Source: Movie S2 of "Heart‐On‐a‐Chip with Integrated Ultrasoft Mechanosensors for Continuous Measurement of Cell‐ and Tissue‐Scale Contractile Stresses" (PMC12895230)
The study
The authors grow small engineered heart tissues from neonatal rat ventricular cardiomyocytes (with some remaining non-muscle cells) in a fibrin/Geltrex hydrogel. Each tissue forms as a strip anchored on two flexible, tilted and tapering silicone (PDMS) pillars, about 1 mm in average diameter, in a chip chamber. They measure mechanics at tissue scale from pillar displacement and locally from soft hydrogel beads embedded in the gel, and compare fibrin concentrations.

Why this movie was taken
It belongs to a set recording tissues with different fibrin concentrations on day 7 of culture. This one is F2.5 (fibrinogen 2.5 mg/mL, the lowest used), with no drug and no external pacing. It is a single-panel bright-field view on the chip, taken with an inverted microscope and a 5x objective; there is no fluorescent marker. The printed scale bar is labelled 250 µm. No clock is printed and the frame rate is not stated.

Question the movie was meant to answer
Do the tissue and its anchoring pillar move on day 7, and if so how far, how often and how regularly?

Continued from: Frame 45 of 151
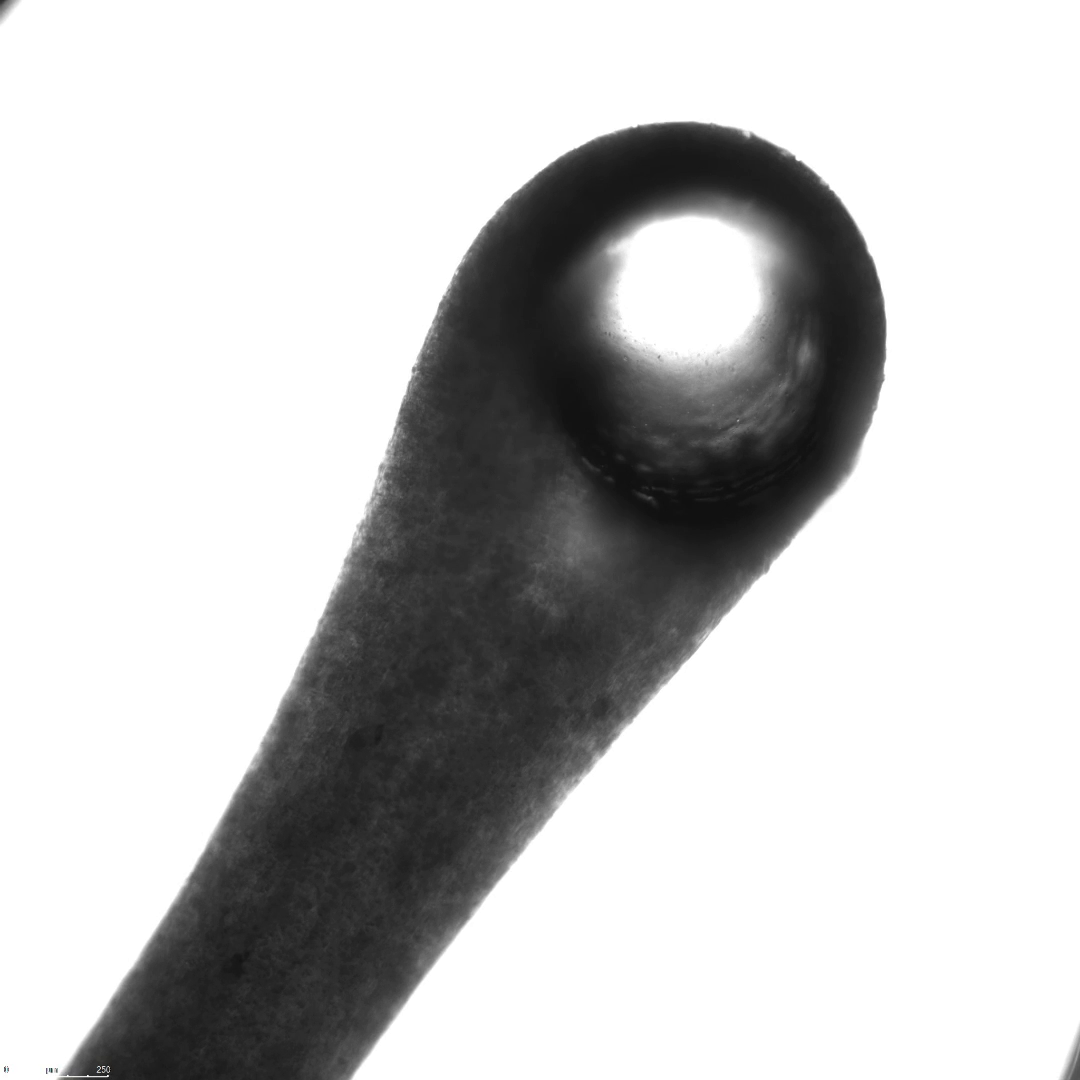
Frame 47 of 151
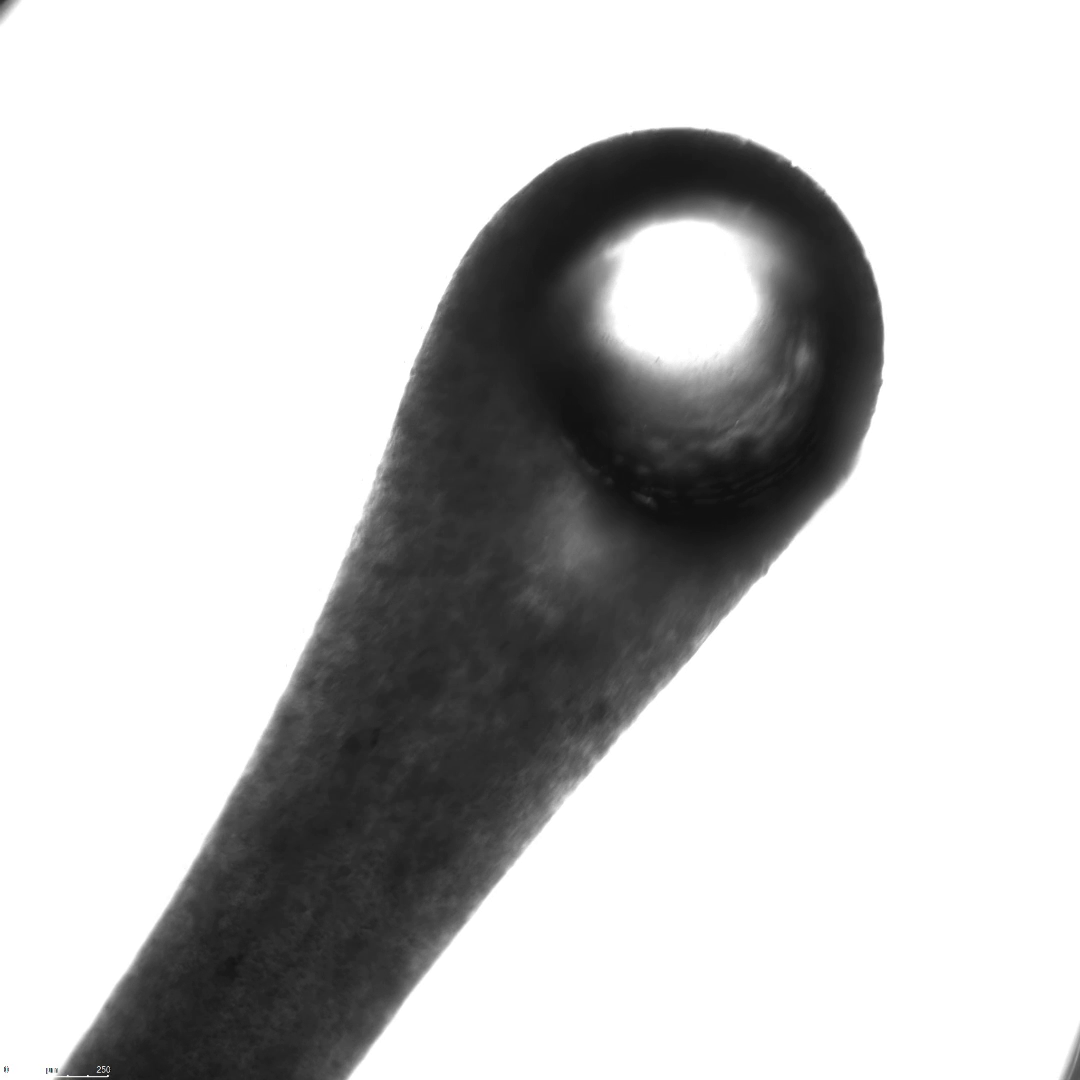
The tissue has begun its fifth spontaneous twitch and is in the fast early rise. The collar moves about 16 µm toward the strip, but the pillar's opening only about 10 µm and its strip-side wall about 5 µm, so the silicone is only starting to bend. Tissue texture, crisp at frame 45, is now smeared along the strip, as expected while myosin is shortening the muscle quickly.

Landmarks far down the strip move about 17 µm away from the pillar, as far as the collar, so early shortening again lies mostly beyond the view and draws the visible tissue along. The flank that bulges near each peak has hardly swelled yet, supporting a later pillar-side phase.

The pillar is at nearly the same stage of pull as at frame 12, three beats earlier, which gives about 11–12 frames per beat and supports steady automaticity, probably from the same pacemaking cells each time.

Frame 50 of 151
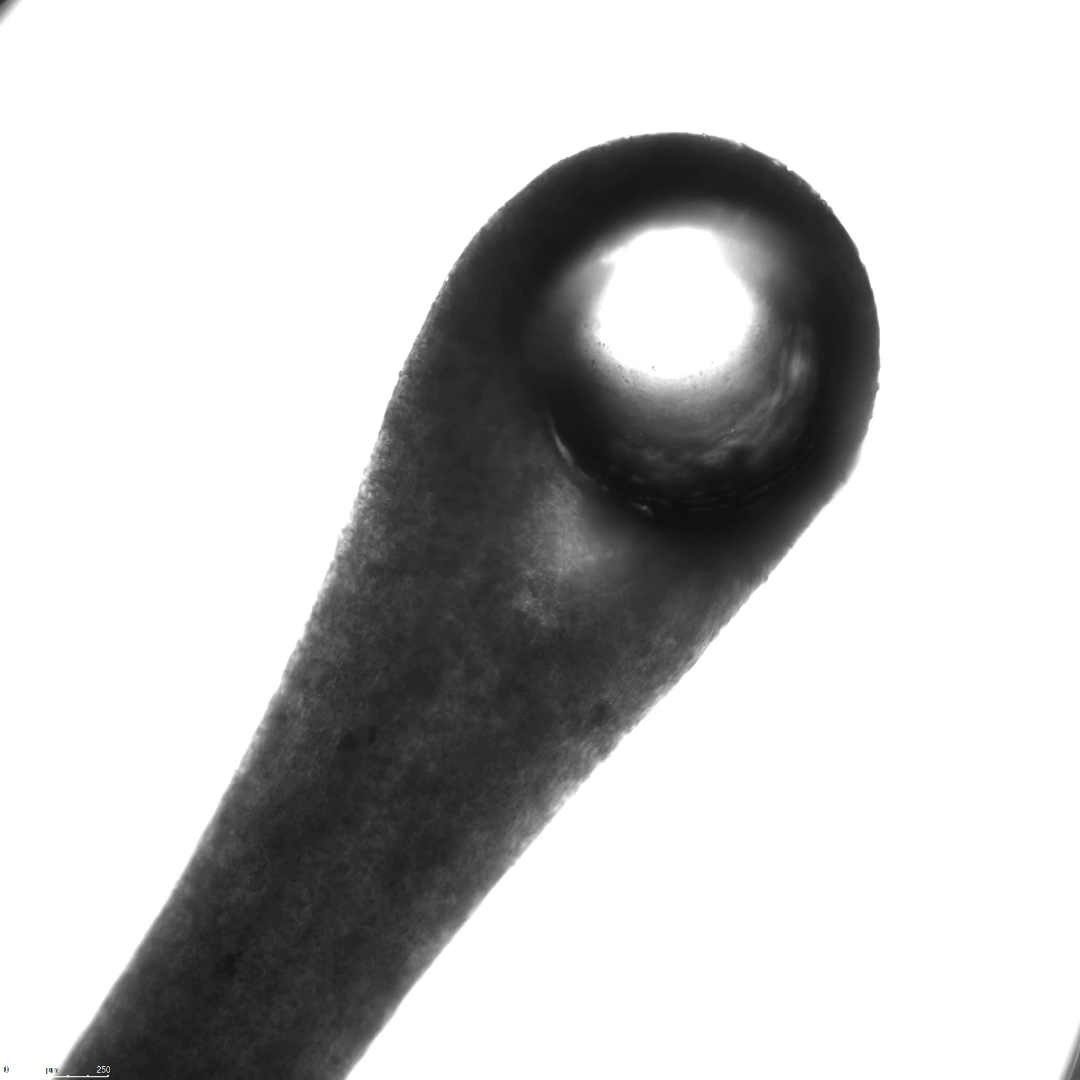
The tissue carries its fifth spontaneous twitch to near its peak. The collar moves about another 17 µm toward the strip and the pillar's opening about 37 µm, against roughly 20 µm for its strip-side wall, so the silicone is still bending and storing energy. Cell texture and the specks at the opening, smeared at frame 47, are sharp again, which suggests that myosin force and the pillar's resistance are close to balance.

Landmarks far down the strip no longer move away from the pillar and shift only about 8 µm sideways while the collar advances, so this later shortening lies mostly beside the pillar. The same flank swells outward by about 30 µm there and the opposite flank by about half as much, so both the order and the asymmetry repeat. Such consistency probably reflects fixed differences in muscle strength, activation or alignment.

If frame 50 is close to the peak, the last four peaks, near frames 15, 27, 38–39 and 50, are 11–12 frames apart, supporting steady automaticity without obvious loss of pull.

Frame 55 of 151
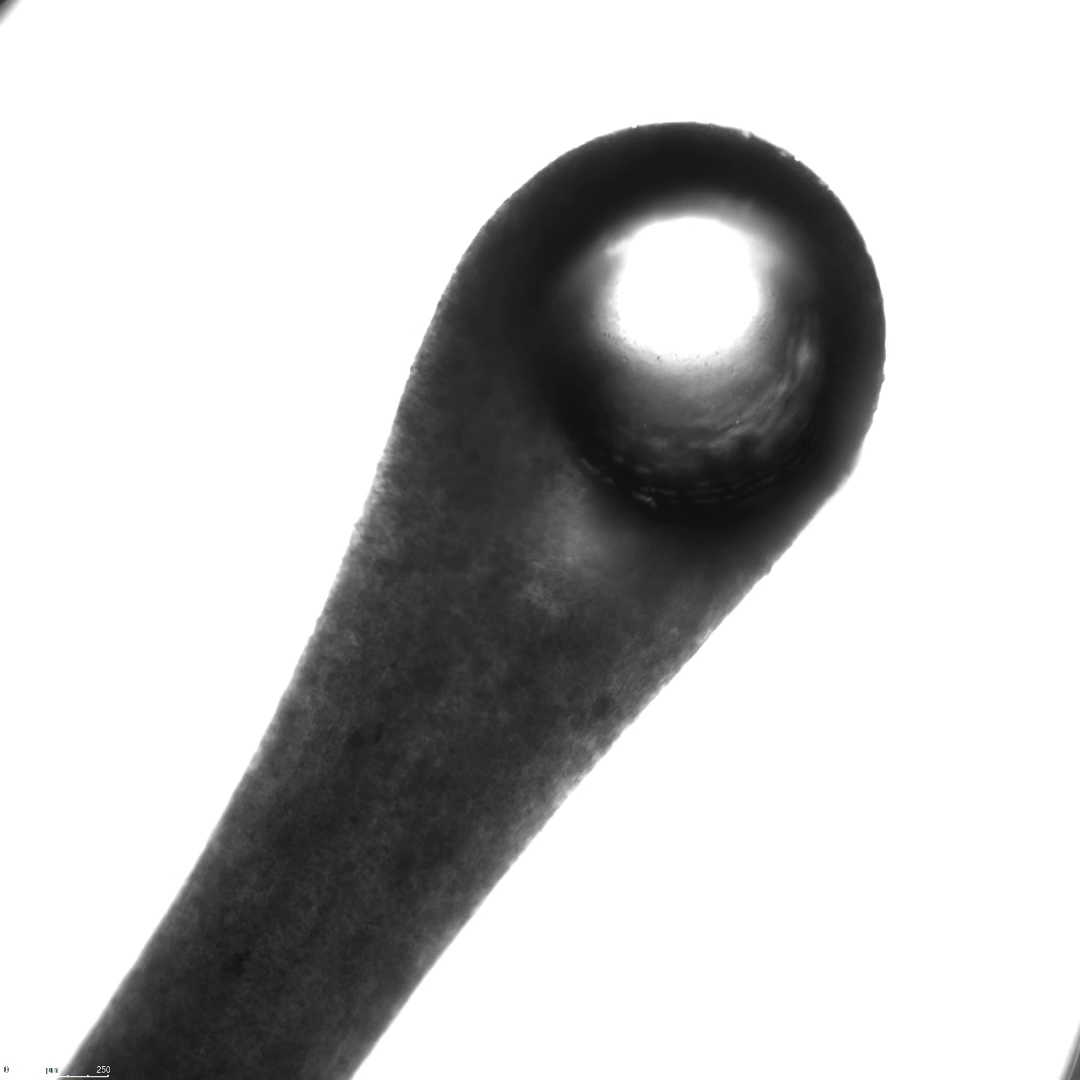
The tissue is relaxing from its fifth twitch, with the pillar nearly back at rest. Recoil begins modestly at the pillar: by frame 52 the collar and the pillar's opening have each moved only about 10 µm. Tissue far down the strip has by then moved about 14 µm back toward the pillar and reached its rest position along the axis, so the distant muscle again re-lengthens first. Smeared texture beside the pillar shows the pillar-side muscle starting to follow. By frame 55 the collar has moved about 30 µm in all and the opening about 43 µm, against roughly 20 µm for the pillar's strip-side wall, so the silicone is unbending. Calcium removal has probably left too few cross-bridges to hold it.

The flank that bulged draws in by about 27 µm, and landmarks down the strip follow sideways. Texture is sharper again, so motion is slowing, although the opening has not quite retraced its rise.

This slow-then-fast course closely matches frames 15–20, three beats earlier: about 11–12 frames per beat, supporting steady automaticity and consistent relaxation.

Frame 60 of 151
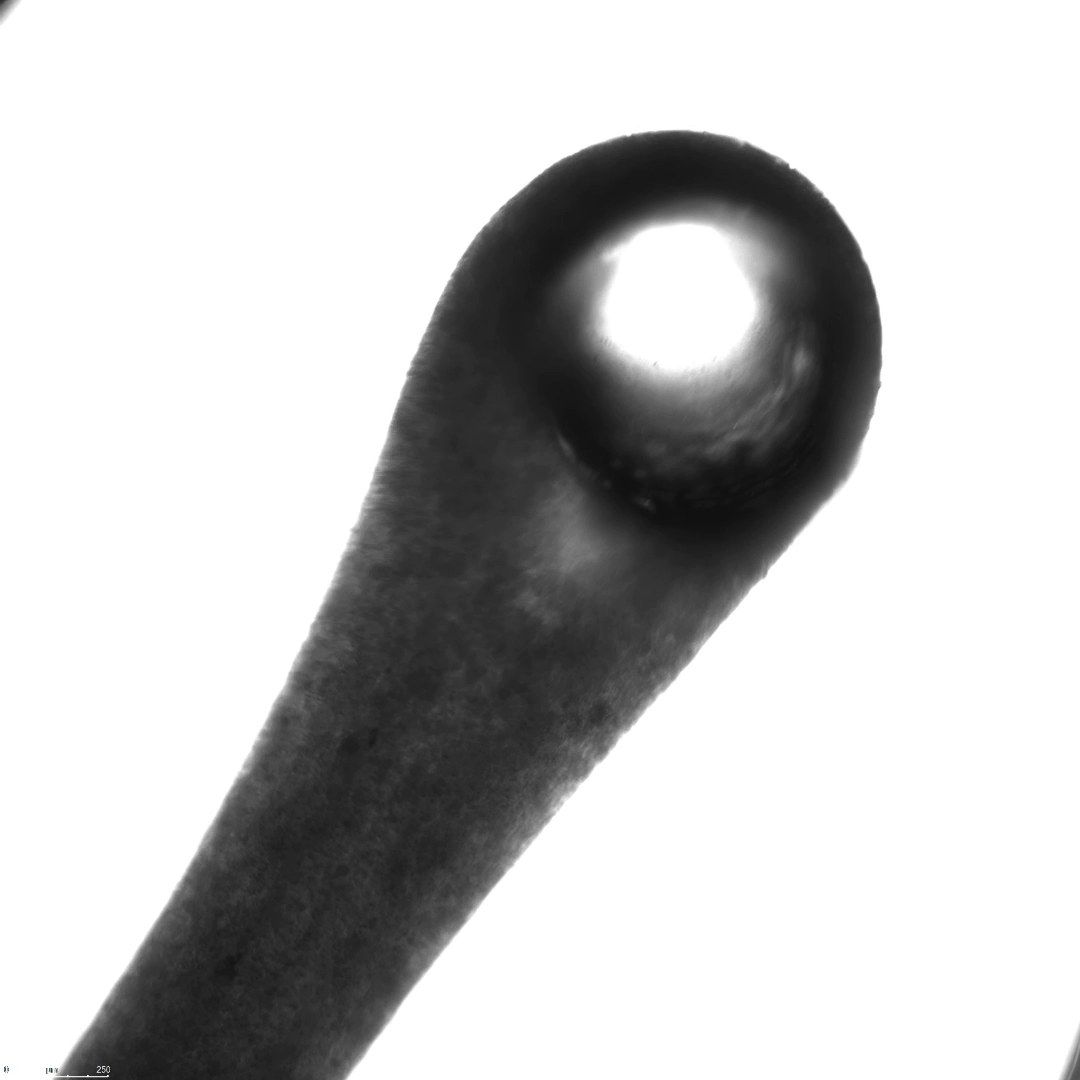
The tissue rests briefly, then rises into its sixth spontaneous twitch. Between frames 55 and 57 the collar and the pillar's opening move less than about 5 µm, so recoil was already essentially complete at frame 55. By frame 60 the collar and the opening have each moved about 25 µm toward the strip, against about 11 µm for the pillar's strip-side wall, so the silicone is bending again.

Landmarks far down the strip move about 15 µm away from the pillar. Much of the early shortening therefore lies beyond the view, with the pillar-side segment adding about 10 µm so far. The flank that bulges at each peak has swelled only about 10 µm, but its sideways-streaked texture suggests the pillar-side phase is under way, with the peak still ahead.

The pull and blur closely match frame 25, three beats earlier, again giving 11–12 frames per beat. Spontaneous depolarisation, probably from the same pacemaking cells, is keeping a steady rhythm.

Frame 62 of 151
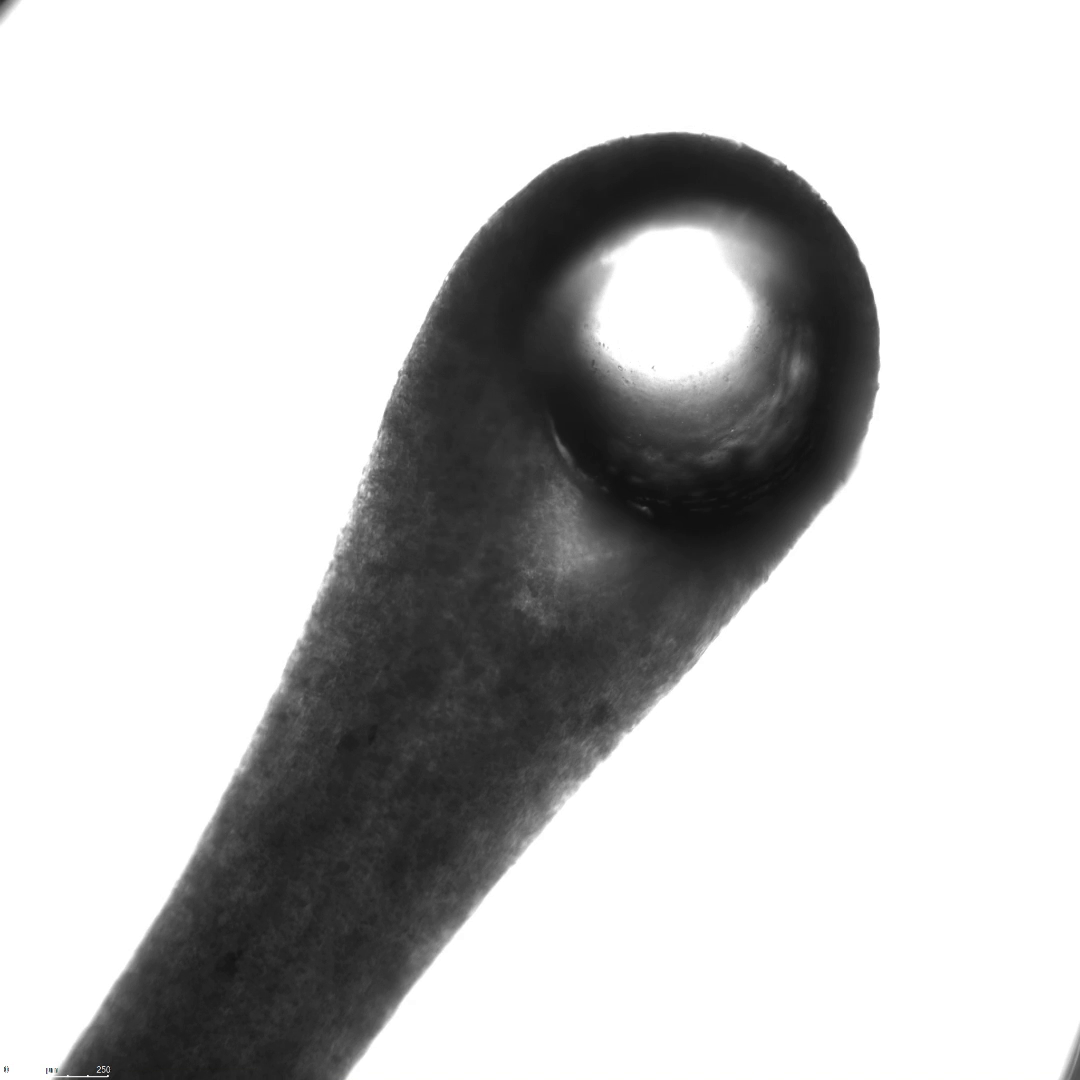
The tissue carries its sixth spontaneous twitch to near its peak, finishing with the late, pillar-side phase seen in earlier beats. The collar advances only about 8 µm more, while the pillar's opening moves about 24 µm toward the strip, so the silicone is still bending. The same flank swells outward by about 25 µm, and landmarks far down the strip slip about 6 µm back toward the pillar. Cell texture on that flank, streaked sideways at frame 60, is crisp at frame 62, so myosin force is probably close to balance with the pillar's resistance.

Frame 61 repeats frame 60, blur included, and so far every exposure has been held for two or three frames. These are not pauses in shortening, and each beat is really sampled fewer than five times.

This state closely matches frame 27, three beats earlier, and a peak near frame 62 follows the last by about 12 frames. Pull and rhythm both appear maintained over six beats, without visible fatigue.

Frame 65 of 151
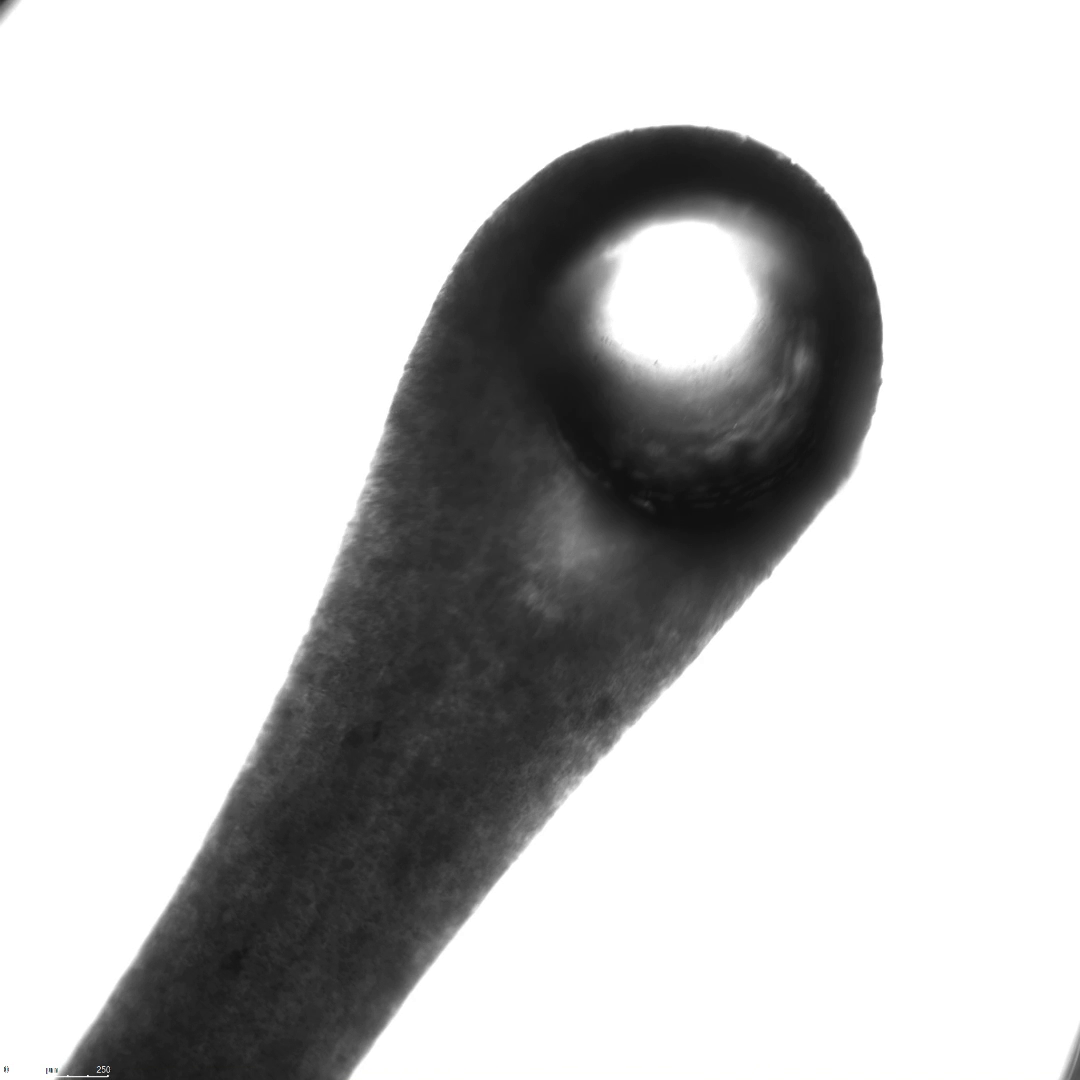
The tissue is relaxing from its sixth spontaneous twitch, and the pillar is more than halfway through its recoil. The collar moves about 20 µm away from the strip and the pillar's opening about 26 µm, against only about 13 µm for its strip-side wall, so the silicone is unbending. Tissue texture is smeared, so fast motion continues. Calcium removal is probably letting cross-bridges detach faster than they reattach, and the loaded pillar re-stretches the muscle.

The flank that bulged draws in by about 11 µm. Landmarks far down the strip move about 13 µm toward the pillar and slightly past their rest position, so tissue beyond the view has already re-lengthened while the pillar-side segment remains short.

This closely repeats frame 30, 35 frames earlier. Rise, peak and recoil have now all recurred at that three-beat spacing, about 11.7 frames per beat, which strengthens the case for regular automaticity, although sampling could still hide small beat-to-beat variation.

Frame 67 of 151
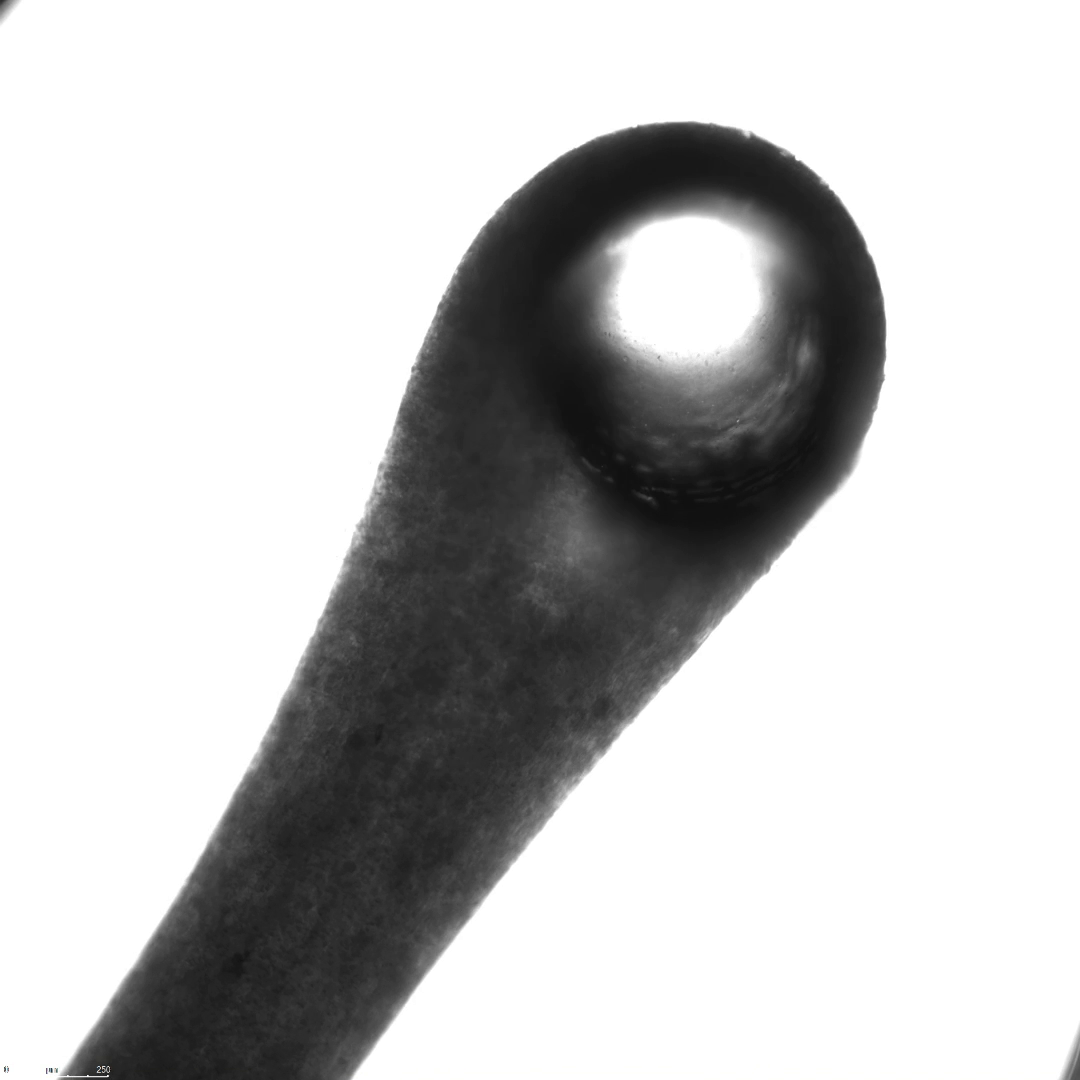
The tissue is in the last part of relaxation after its sixth spontaneous twitch, and the pillar is back at rest. The collar moves only about 13 µm further from the strip, while the pillar's opening returns roughly 21 µm, against about 13 µm for its strip-side wall, so the silicone is still unbending. Cell texture along the flank, smeared at frame 65, is crisp again. Motion is therefore dying away, probably because little activating calcium and few force-bearing cross-bridges remain.

The flank that bulged draws in by another 20–25 µm, while landmarks far down the strip shift only about 10 µm, mostly sideways. The pillar-side tissue is again the last to slim. Summed since frame 62, the recoil cancels the twitch's rise, so no residual shortening is evident at this precision.

This state closely matches frame 32, three beats earlier, consistent with steady automaticity and unimpaired relaxation. A seventh twitch has not visibly begun.

